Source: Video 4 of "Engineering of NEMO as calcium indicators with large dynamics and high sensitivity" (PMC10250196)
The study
The authors build a set of genetically encoded calcium indicators, called NEMO, from the green fluorescent protein mNeonGreen, and test them in cultured cells, neurons, mouse brain and plants.

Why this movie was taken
It is the plant test, asking whether a sensor can be used at a very small subcellular site. Leaves of transgenic Arabidopsis thaliana (10-day-old seedlings, wild-type background) express NEMOm fused to PDLP1, a marker protein of plasmodesmata, the roughly 30–60 nm wide structures between plant cells. NEMOm gets brighter when calcium rises, and the fusion places it at plasmodesmata. The single panel shows the lower (abaxial) leaf side, imaged by Airyscan confocal microscopy with 488 nm excitation. No stimulus is mentioned. The colours appear to be an intensity scale, but the paper does not explain them. Images were taken every 2 s; there is no printed clock, and it is not stated whether every image is included (352 frames). Scale bar 5 µm.

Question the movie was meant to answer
Does the NEMOm signal near plasmodesmata change over time, and if so, where and how?

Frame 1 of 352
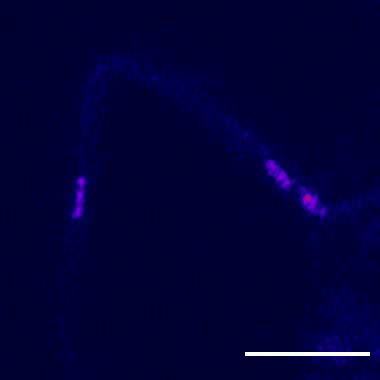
Neighbouring cells in the lower leaf surface, probably epidermal pavement cells, share walls crossed by plasmodesmata, membrane-lined channels that join their cytoplasms and carry sugars, hormones, RNAs and small proteins. PDLP1 sits in the plasma membrane lining these channels and its short tail faces the cytosol (PMC4231120), so the fused NEMOm probably reads calcium in the thin cytosol at the channel and its mouth. In other work, raised cytosolic calcium closes plasmodesmata, and a calcium-binding protein there promotes callose deposition (PMC5488192). The experiment asks whether a sensor held here can follow calcium in so small a space, with no stimulus mentioned.

The sensor is concentrated in three patches, roughly 1-1.7 µm long: one on one wall of the central cell, and two close together on another, near a junction of three cell borders. A single plasmodesma is far narrower, so each patch is probably a cluster, such as a pit field. The membrane elsewhere carries sparser sensor, and the dark interior fits a large vacuole. At the junction, the border between the two neighbours carries signal while the central cell's own side wall hardly does. The curved wall and that border both belong to the neighbour across the curved wall, so calcium is possibly higher there. One image cannot show whether the clusters are at rest, since brightness combines sensor amount with calcium.

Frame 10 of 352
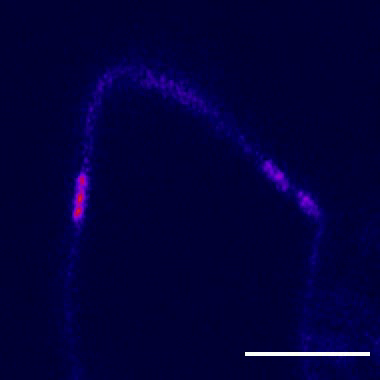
Calcium probably rises in the central cell, strongest so far at the lone plasmodesmal cluster. The lone cluster flickers up at frame 5, all three clusters fade to about half of their starting level by frames 7 and 8, and then the cell's whole visible outline brightens over two images. By frame 10 the lone cluster is more than twice its starting level, the curved membrane about three times, and the side wall beyond the junction about eight times. That takes only about 4 s if every image is shown, probably too fast for new PDLP1 delivery, so calcium binding to sensor already in place is more likely. Calcium could enter through plasma-membrane channels or leave the ER or vacuole; the movie cannot say which.

The paired clusters merely return to about their starting level, while the border between the two neighbours, which has no central-cell membrane, goes dark. The signal at the paired clusters and curved wall also moves about 0.1 µm toward the cell's interior. Both changes fit calcium falling in the neighbour and rising in the central cell, so the sensor on the inner face of the wall now dominates. A slightly different depth of the cell could also tighten the outline, but would less easily darken one border while brightening the others.

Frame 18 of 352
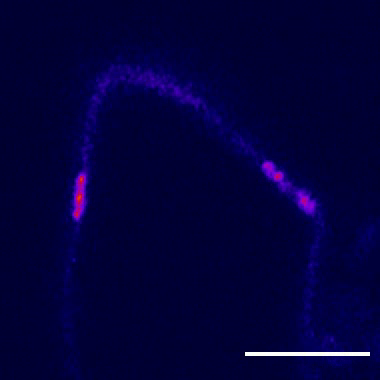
Calcium probably takes a second step upward across the central cell, rather than reaching the paired plasmodesmal clusters late. The paired clusters have been rising since frame 9, together with the rest of the outline, and all parts climb further to a shared maximum at frames 15 to 17. Relative to frame 10, the paired clusters and the side wall beyond the junction then stand nearly twice as high, the curved membrane about 1.4 times and the lone cluster about 1.3 times. By frame 18 everything has eased slightly, with the paired clusters still above their frame 10 level.

The border between the two neighbours stays dark, and the signal stays on the inner side of the walls, so the rise probably remains in the central cell. The shared timing gives no sign of a wave travelling along the cell edge at this sampling. The unequal gains could mean that the lone cluster's side started nearer its ceiling, or that each site has its own balance of calcium entry and removal. Whether the channels narrow in response cannot be seen, because nothing here reports transport.

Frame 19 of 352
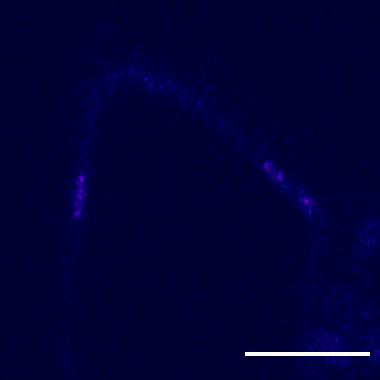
Calcium probably drops steeply throughout the central cell. Within one image interval, 2 s if every image is shown, all three clusters and the curved membrane fall to roughly a quarter to a third of their level, and the side wall beyond the junction to about a fifth. Such an even loss on walls facing different ways is what one shared cytosol would give as calcium is pumped out or bound and leaves NEMOm. The fall is fast, so a contribution from a slight change of depth cannot be excluded. However, the clusters neither blur nor shift, and the diffuse signal in the neighbouring cell hardly changes, which argues against both a large focus shift and weaker illumination.

The clusters keep their places along the walls, so the channels and their PDLP1 have not visibly moved or dispersed. The border between the two neighbours was already dark and stays so, which fits an event confined to the central cell.

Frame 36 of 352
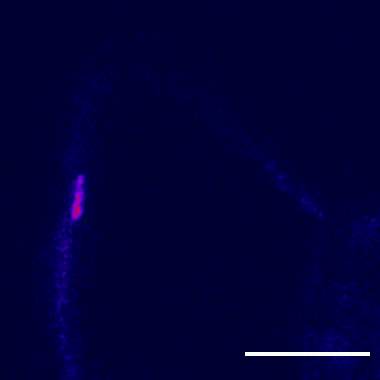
Calcium probably surges in the cell across the lone plasmodesmal cluster's wall, not in the central cell. After frame 19 the signal keeps falling, to about a tenth of its frame 18 level one image later, and everything stays dim from frame 20 through 34, about 30 s if every image is shown. At frames 35 and 36 the lone cluster then climbs about tenfold, and the membrane along the same wall, away from the curved end, lights up with it. That membrane signal lies about 0.2 µm farther outward than during the earlier rise, where the neighbour's face of the wall would be. The curved end stays nearly dark and the paired clusters recover only slightly.

A surge in the neighbour would brighten the lone cluster because PDLP1 probably sits at both ends of its channels. A tilt of the tissue could also favour one side, but the lone cluster's width does not change.

The clusters keep their width and place through the long dim phase, so it is probably low calcium, and frame 1 was well above rest.

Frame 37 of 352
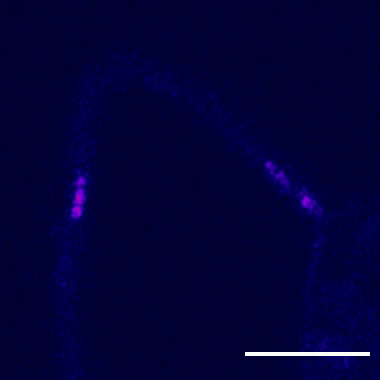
Calcium probably now rises on the far side of the lone wall's neighbour, at the paired plasmodesmal clusters, just as the first surge begins to clear. Within one image interval, 2 s if every image is shown, the paired clusters brighten more than threefold and the curved membrane reappears, while the lone cluster loses about a fifth of its signal and the membrane beyond it more than half. The signal at the paired clusters lies on the outer side of their wall, unlike frames 10 to 18, and a trace returns along the border between the two neighbours. Both point to the neighbour across the curved wall, though the side wall beyond the junction also gains weakly, so the central cell may take part.

A response reaching one stretch of wall an image later than another fits a calcium signal that spreads or starts separately in adjoining cytoplasm. A tilt of the leaf could also trade one side for the other, but the diffuse signal beyond the junction does not change. The clusters return at the same wall positions, so PDLP1 evidently stayed anchored through the dim phase.

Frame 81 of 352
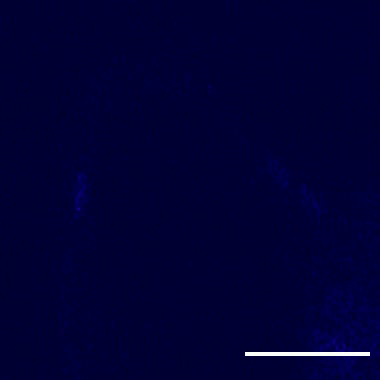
Calcium near the plasmodesmata probably falls to a low resting level, rises again in the central cell, and falls back. All three clusters and the membrane are faint by about frame 40 and stay so through frame 59. The signal then climbs over several images, holds from about frame 63 to 69 and is nearly gone by 74, roughly 25 s in all if every image is shown, and about a minute after frame 36. Calcium entry followed by pumping out of the cytosol could produce this.

The side wall beyond the junction brightens clearly, while the border between the two neighbours stays dark, as in frames 10 to 18, so the central cell is again the likely source. The rise is weaker than that one, about a quarter of its peak at the lone cluster and half at the paired ones, and the two sides are about equally bright.

The clusters keep their positions, lengths and widths between rises, and the diffuse signal beyond the junction drifts only slowly, so neither dispersal of PDLP1 nor varying focus or illumination explains the change well. The intervals so far do not establish a rhythm.

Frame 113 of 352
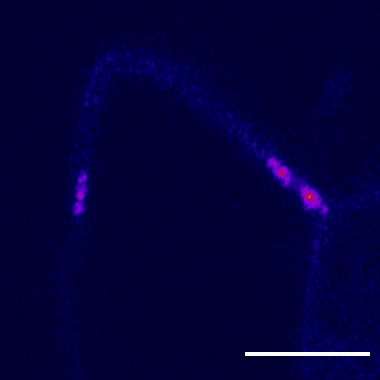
Calcium near the plasmodesmata probably stays low for about 50 s, if every image is shown, and then rises in more than one cell at once. The lone cluster alone blips up for an image or two at frames 83 and 104. From about frame 102 the paired clusters sit slightly raised, and from 109 all three clusters climb over several images; by 113 the paired ones are about eight times their frame 108 level and the lone one about five times.

All three borders at the junction now brighten: the curved wall, the central cell's side wall and the border between the two neighbours. No single cell owns all three, so at least two cells probably respond. The band along the curved wall is also broad and lies farther outward than at frames 10 to 18, which points to the neighbour across it. The brighter clusters probably hold more PDLP1-bound sensor, and need not hold more calcium.

The diffuse signal beyond the junction does not fade as the walls brighten, so a focus shift is not needed. The gap since the frame 66 rise is longer than the one before it, so no rhythm is evident.

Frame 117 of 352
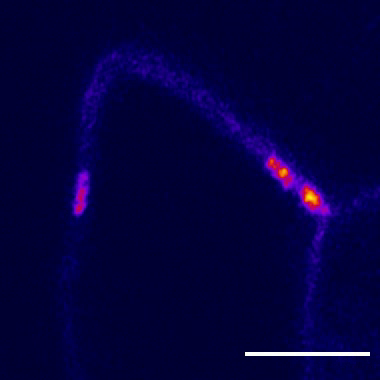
Calcium around the plasmodesmata probably continues to rise in several cells together, so frame 113 caught this episode on its way up. The paired clusters gain signal over four successive images and roughly double, reaching the highest level seen so far. The lone cluster gains less in absolute terms but nearly as much in proportion, about 1.8-fold, and the curved membrane, the side wall beyond the junction and the border between the two neighbours rise by similar factors. Such even scaling fits one shared rise read by sensor of different local amounts, and gives no evidence that the lone cluster's side receives less calcium or clears it faster.

The rise is therefore not confined to the channels: clusters and nearby membrane follow the same course. The spots within the paired clusters keep their arrangement and width as they brighten, so sensor already anchored there is probably binding more calcium. The climb takes several images and the diffuse signal beside the side wall stays steady, which favours calcium over focus.

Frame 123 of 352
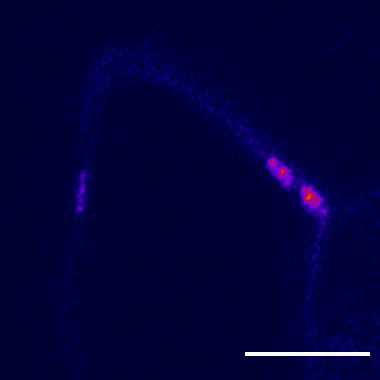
Calcium near the plasmodesmata passes its peak, probably at frame 119, and is then cleared, slightly earlier at the lone cluster. The paired clusters are still gaining until frame 119, when the curved membrane and the side wall beyond the junction also peak. The lone cluster then fades to about half by frame 122 and a third by 123, while the paired clusters keep more than three quarters of their peak until 122 and drop to half at 123. If every image is shown, the two sides are offset by only about 2 s. Calcium pumps may clear the lone cluster's side sooner, or calcium entry near the junction may last longer.

The border between the two neighbours and the central cell's side wall decline over the same images, so more than one cell is probably clearing calcium. A short plateau, a staggered decline and walls that stay narrow as they dim fit a calcium pulse, although a slight tilt could exaggerate the offset. The clusters keep their positions, so loss of anchored PDLP1 is unlikely.

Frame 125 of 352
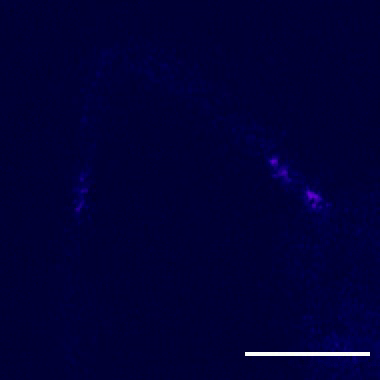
Calcium near the plasmodesmata probably keeps falling toward its low level, ending most of an episode that has lasted about 32 s if every image is shown. The paired clusters halve in each of two successive images, and the lone cluster, already dim, fades by a little less, so the two sides converge. In plants, calcium pumps and exchangers move calcium out of the cytosol into the cell wall, vacuole or ER, and the sensor darkens as it releases its calcium. The paired clusters still stand at about twice their level before the rise. The remaining spots lie where the brightest ones were, which fits anchored PDLP1 carrying calcium-poor sensor.

The side wall beyond the junction and the border between the two neighbours fade over the same two images, while the diffuse signal beside them stays steady. A fall shared by clusters and membranes in adjoining cells, without blurring or displacement, fits calcium clearance better than a focus shift, though a small change of depth cannot be excluded.

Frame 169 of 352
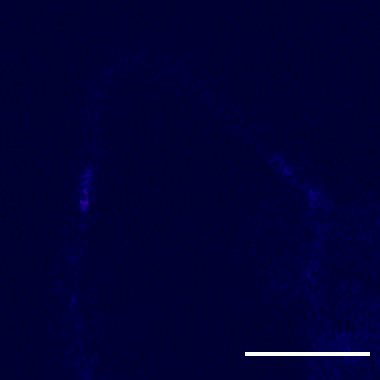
Calcium near the plasmodesmata probably rebounds briefly and then stays mostly low for over a minute, if every image is shown. At frames 126 to 129 the paired clusters and the side wall beyond the junction brighten again, to about a sixth to a quarter of the frame 119 peak, before fading by 132. Afterwards the clusters are faint but keep their places and widths, consistent with anchored PDLP1 carrying calcium-poor NEMOm. The lone cluster alone breaks this quiet twice: it roughly triples at frame 142, with the membrane toward the curved end, and rises more weakly at 167, with the membrane on its other side. Each lasts only a few images, and the paired clusters do not follow.

Meanwhile, a diffuse patch about 1.5–2 µm across emerges just inside the central cell near the junction from about frame 135, peaks near 150 and is gone by 160. It changes slowly and does not follow the clusters, so it is probably not a calcium event. Cytoplasm or ER carrying sensor, membrane at another depth, or an autofluorescent body such as a plastid could explain it.

At frame 169 the lone cluster is easing back as the side wall beyond the junction faintly reappears.

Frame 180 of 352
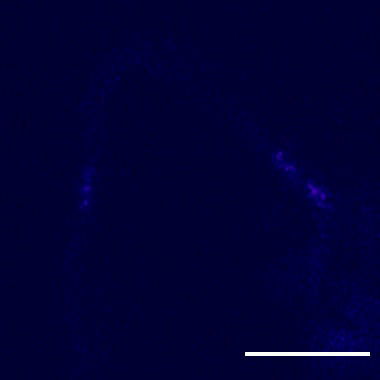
Calcium probably rises briefly near the junction and then again at both plasmodesmal sites, more weakly and out of step. Between frames 169 and 171 the paired clusters and the side wall beyond the junction brighten over successive images, with a slight gain at the curved end, and by 173 nearly all of this is lost. The lone cluster hardly changes. If every image is shown, that lasts under about 10 s, far shorter than the frame 113 episode. Rise and fall are both graded, and the border between the two neighbours stays nearly dark, so a short calcium rise near the junction, probably in the central cell, fits; the neighbour that shares the side wall could contribute.

After a few dim images, the lone cluster recovers a little at frame 178 and the paired clusters at 180, about as bright as at 171, while the side wall stays faint. The two walls again act separately. With so weak a signal, it is not clear whether the second rise is confined to the channels or simply visible only where sensor is densest.

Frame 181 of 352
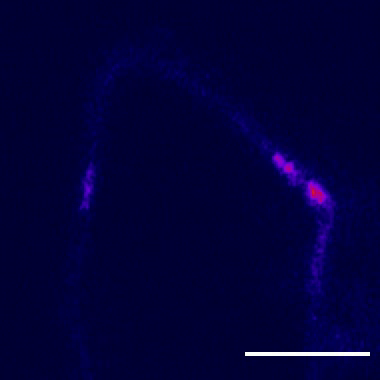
Calcium probably jumps in the central cell, most strongly near the junction. Within one image interval, 2 s if every image is shown, the paired clusters brighten more than fourfold, the side wall beyond the junction about sixfold and the curved membrane about fivefold, while the lone cluster nearly triples. Calcium entering through plasma-membrane channels could load NEMOm this fast, and the spots brighten where they already were, so new PDLP1 delivery is not needed.

The border between the two neighbours gains much less in absolute terms than the side wall, so the central cell is the likelier source, perhaps with the neighbour that shares its side wall. The membrane brightens along with the channels, so the rise is not confined to plasmodesmata.

The step is more abrupt than the climb of frames 113 to 117, and an optical shift could add to it. However, the diffuse signal beyond the junction rises slightly rather than fading, and the clusters keep their width, so focus is not needed to explain it. A gradual decline would strengthen the calcium reading.

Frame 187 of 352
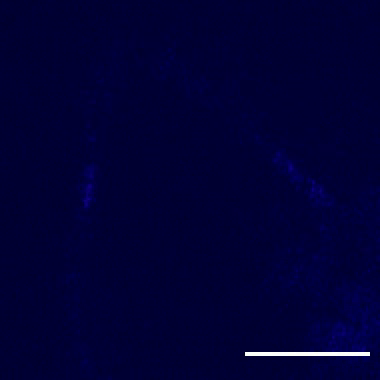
Calcium probably peaks and is cleared within about 12 s, if every image is shown, and the response seems to pass from the central cell to the neighbour across the curved wall. The side wall beyond the junction, part of the central cell's outline, is strongest at frames 181 and 182 and then fades. The border between the two neighbours is still climbing then and peaks at 183 and 184, when the curved membrane is also near its maximum. As this happens, the signal along the wall leading to the curved end moves toward its outer side, as expected if the neighbour's face takes over. The delay is only about 4 s, so calcium or a messenger could cross the wall, or both cells could answer a shared cue at slightly different speeds; the movie cannot separate these.

The clusters, which probably carry sensor from both cells, peak at 182 to 183 and then fade step by step until little remains at 187. The lone and paired clusters decline nearly together. A small change of depth could add to this exchange between borders, but the clusters keep their width and positions, so PDLP1 evidently stays anchored and clearance is the simpler reading.

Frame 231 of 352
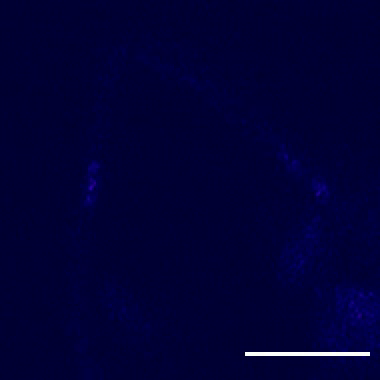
Calcium probably surges twice along the lone plasmodesmal cluster's wall in this interval, against an otherwise low background. After a small rise at frames 196 to 197, the membrane farther along that wall lights up at 203; at 204 the lone cluster jumps to about twelve times its frame 202 level, the membrane toward the curved end follows, and at 205 the curved end itself brightens. The order suggests a signal running along the cell edge within a few seconds, if every image is shown. It then fades over about 10 s. A second surge, about two thirds as high, peaks at frame 213 and is gone by 216. The paired clusters rise only modestly, at 205, 209, 213 and around 222 to 225. Calcium entry is therefore probably local to the lone wall, in the central cell, its neighbour or both, since the band of membrane at 204 is broad.

The diffuse patch inside the central cell near the junction returns by frame 194 and persists, and a fainter one appears inside the lone wall by 231. They hold steady through both surges, so they probably do not report this calcium, and focus does not change much. Cytoplasm, sloping membrane or an autofluorescent plastid could explain them.

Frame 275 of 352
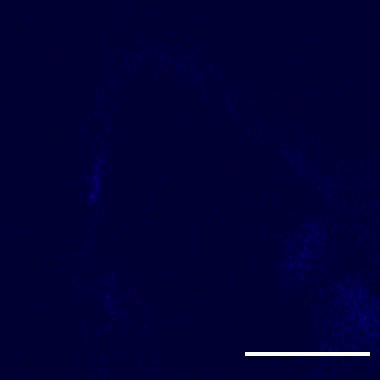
Calcium probably rises in two short episodes along different walls and otherwise stays low, until everything is quiet for the last half minute if every image is shown. After a brief weak rise at the paired clusters near frame 234, the lone cluster climbs at 242 to 245, to about five times its resting level, with the membrane toward the curved end; the paired clusters follow only weakly. At frames 254 to 257 the order differs: the side wall beyond the junction and the paired clusters peak at 255 and the lone cluster one image later, with a slight gain along the border between the two neighbours. Either rise lasts about 8 s. Calcium entry could start near the lone wall in one case and near the junction in the other, and in the second it may spread to the other side, although a shared cue with different delays would look the same.

From frame 258 the clusters stay faint, the paired ones nearly lost in the membrane. The diffuse patch near the junction persists almost unchanged through both episodes, which supports a stationary structure rather than a calcium event and argues against a large focus shift. The tissue has drifted slowly sideways, and slow change of depth or bleaching may weaken later signals.

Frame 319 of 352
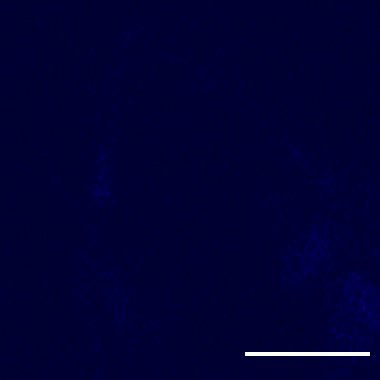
Calcium near the plasmodesmata probably rises in a series of short, separate events on different parts of the cell edge. The membrane along the lone wall, farther from the curved end, lights up at frame 277, and the lone cluster follows one image later, as if a signal ran along the wall. At 284 the curved end flashes for about two images, with only a modest gain at the clusters. The paired clusters and the side wall beyond the junction rise weakly at 290 and 291. The lone cluster then rises at 298 and 302 and most strongly at 305, to several times its resting level, with a broad band of membrane beyond it. As that fades, the paired clusters brighten modestly at 307 and the side wall at 308 to 309. If every image is shown, each event lasts only about 4 to 10 s.

These events recur at the lone wall and sometimes reach the paired clusters later, so local calcium entry there, or in the neighbour across it, becomes more plausible. The diffuse patches near the junction persist through them, arguing against changing illumination or focus. By 319 all three clusters are faint, at their lowest level so far.

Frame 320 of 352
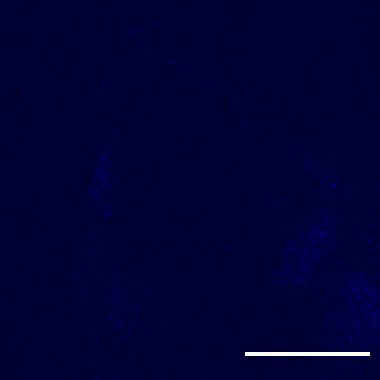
Calcium near the plasmodesmata probably stays low, with no new rise or fall across this single image interval (2 s if every image is shown). The paired clusters remain barely visible. The lone cluster looks slightly longer and grainier, and the diffuse patch inside the central cell near the junction rearranges a little, but neither change exceeds frame-to-frame flicker.

The steady state is still informative. The diffuse patches are now at least as bright as the clusters, although PDLP1 concentrates the sensor at plasmodesmata. NEMO sensors brighten more than a hundredfold with calcium (PMC10551778), so at low calcium even dense sensor can be nearly dark. The patches persisted through earlier rises and falls, so they may carry light that does not depend on calcium, such as autofluorescence from plastids, or lie in cytoplasm or membrane at another depth. A slow change of depth or bleaching could also have dimmed the clusters, so their faintness cannot be read as low calcium alone.

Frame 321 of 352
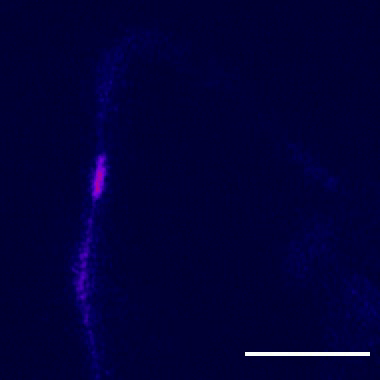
Calcium probably surges again along the lone plasmodesmal cluster's wall, most likely in the cell across it. Within one image interval (2 s if every image is shown), the lone cluster brightens about sixteenfold and the membrane along the same wall, nearly invisible before, lights up as a narrow line, with a weaker gain toward the curved end. That line lies about 0.2 µm farther outward than the wall signal of frames 10 to 18, as at frame 36, where the neighbour's face would be. The paired clusters stay faint and the side wall beyond the junction does not change, so the central cell as a whole does not seem to respond. Calcium entering near that wall and binding sensor already there would fit.

The lone cluster changes from a faint, grainy patch to a compact streak, but so dim a patch looks grainy anyway. The diffuse patches hold steady within their usual flicker. A shift in depth remains possible, yet it would have to reveal one wall without affecting the rest. A gradual decline with the wall still sharp would favour calcium.

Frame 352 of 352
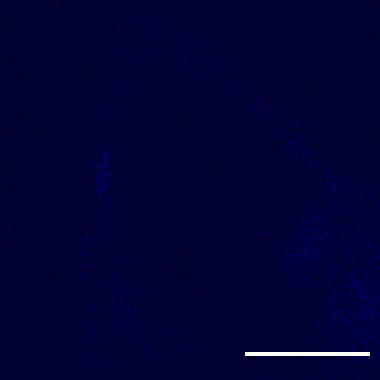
Calcium near the lone plasmodesmal cluster probably rises for one more image and is then cleared over about 8 s, if every image is shown. At frame 322 the cluster more than doubles again, to its highest level in the movie, and the membrane along the same wall peaks with it. Both then fall through frames 323, 324 and 325, and are faint by 326. The wall stays narrow and in place while it dims, so this meets the test I set at frame 321 and favours a calcium pulse, probably in the neighbour across that wall. The diffuse patch inside the central cell weakens during frames 322 to 325, but it had dipped similarly at 317 and 318 without any surge, so it is a poor guide to focus.

No further large surge appears. The lone cluster brightens slightly at frames 346 and 349 and the paired clusters at 350, and all are faint again by 352. The clusters keep their places to the end, so PDLP1 stays anchored. Across the movie, rises that start within one or two images, fade over several and involve particular cells' membranes make real calcium change likely, although no calcium-insensitive marker excludes focus.

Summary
Plasmodesmata join the cytoplasms of neighbouring leaf cells. PDLP1 holds NEMOm in their membrane, probably facing the cytosol, where the sensor brightens as calcium rises. Three clusters, probably pit fields, lie on two walls of one cell, with weaker sensor along the membrane between them.

Times assume every image is shown. The central cell's outline and clusters brighten from 16 s, peak at about 28 s and collapse at 36-38 s. The lone cluster surges at 70 s. A weaker rise of all clusters lasts from about 120 to 145 s. The largest episode at the paired clusters climbs from about 216 s, peaks at 236 s and fades mostly by 248 s, with a small rebound at 254 s. Another peaks at 362–364 s and fades by 372 s. Afterwards rises are mostly short and one-sided, chiefly at the lone cluster: 406, 424, 486, 608 and, highest of all there, 642 s. The junction side leads at 508 s. All is faint by 702 s.

Entry and removal of calcium could produce these pulses. The clusters keep their arrangement and width as they brighten more than twentyfold and dim, so PDLP1 probably stays anchored. The tissue drifts slowly, by about 1.2–1.3 µm.

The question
Yes, the NEMOm signal at plasmodesmata clearly changes over time, rising within seconds and usually fading over several images. The nearby membrane changes with it, so the rises are not confined to the channels. Which borders light up suggests which cell responds. In frames 9–18 the central cell's outline brightens, the border between its two neighbours goes dark and the signal moves about 0.1 µm inward, pointing to the central cell. In frames 36 and 321–323 the lone wall's signal lies about 0.2 µm farther out, pointing to the neighbour across it. In frames 113–123 all three borders at the junction brighten, so at least two cells respond. Focus alone explains this poorly, because clusters do not blur and diffuse signal beyond the junction changes only slowly. Without a calcium-insensitive reference, it cannot be fully excluded. The sensor works at this small site, but the movie cannot resolve single channels or give calcium concentrations.

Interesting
1. Calcium may rise in one cell at a time, or pass between them. In frames 181–184 the central cell's side wall peaks about 4 s before the border between its neighbours. Confidence is moderate for separate responses and low for transfer through plasmodesmata. Sensor expressed in single cells, a calcium-insensitive red PDLP1 fusion and fast z-stacks would test it.

2. Some surges appear farther along the lone wall one image before they reach the cluster (frames 203–205, 277–278), as if a wave ran along the cell edge. Clusters and nearby membrane also scale together in frames 113–117, so plasmodesmata may share a wider rise rather than generate their own. Confidence is moderate for the sharing and low for the wave. Faster imaging and NEMOm targeted evenly to the plasma membrane would help.

3. Pulses appear without a stated stimulus and without clear rhythm. They could be spontaneous, or evoked by mounting or the 488 nm light, since strong blue light raises cytosolic calcium in Arabidopsis seedlings and lanthanum reduces this (PMC4915525). Confidence in either cause is low. Varying light dose and recovery time, blocking calcium entry with lanthanum, and tracking a mobile dye between cells would test the cause and whether pulses close the channels.

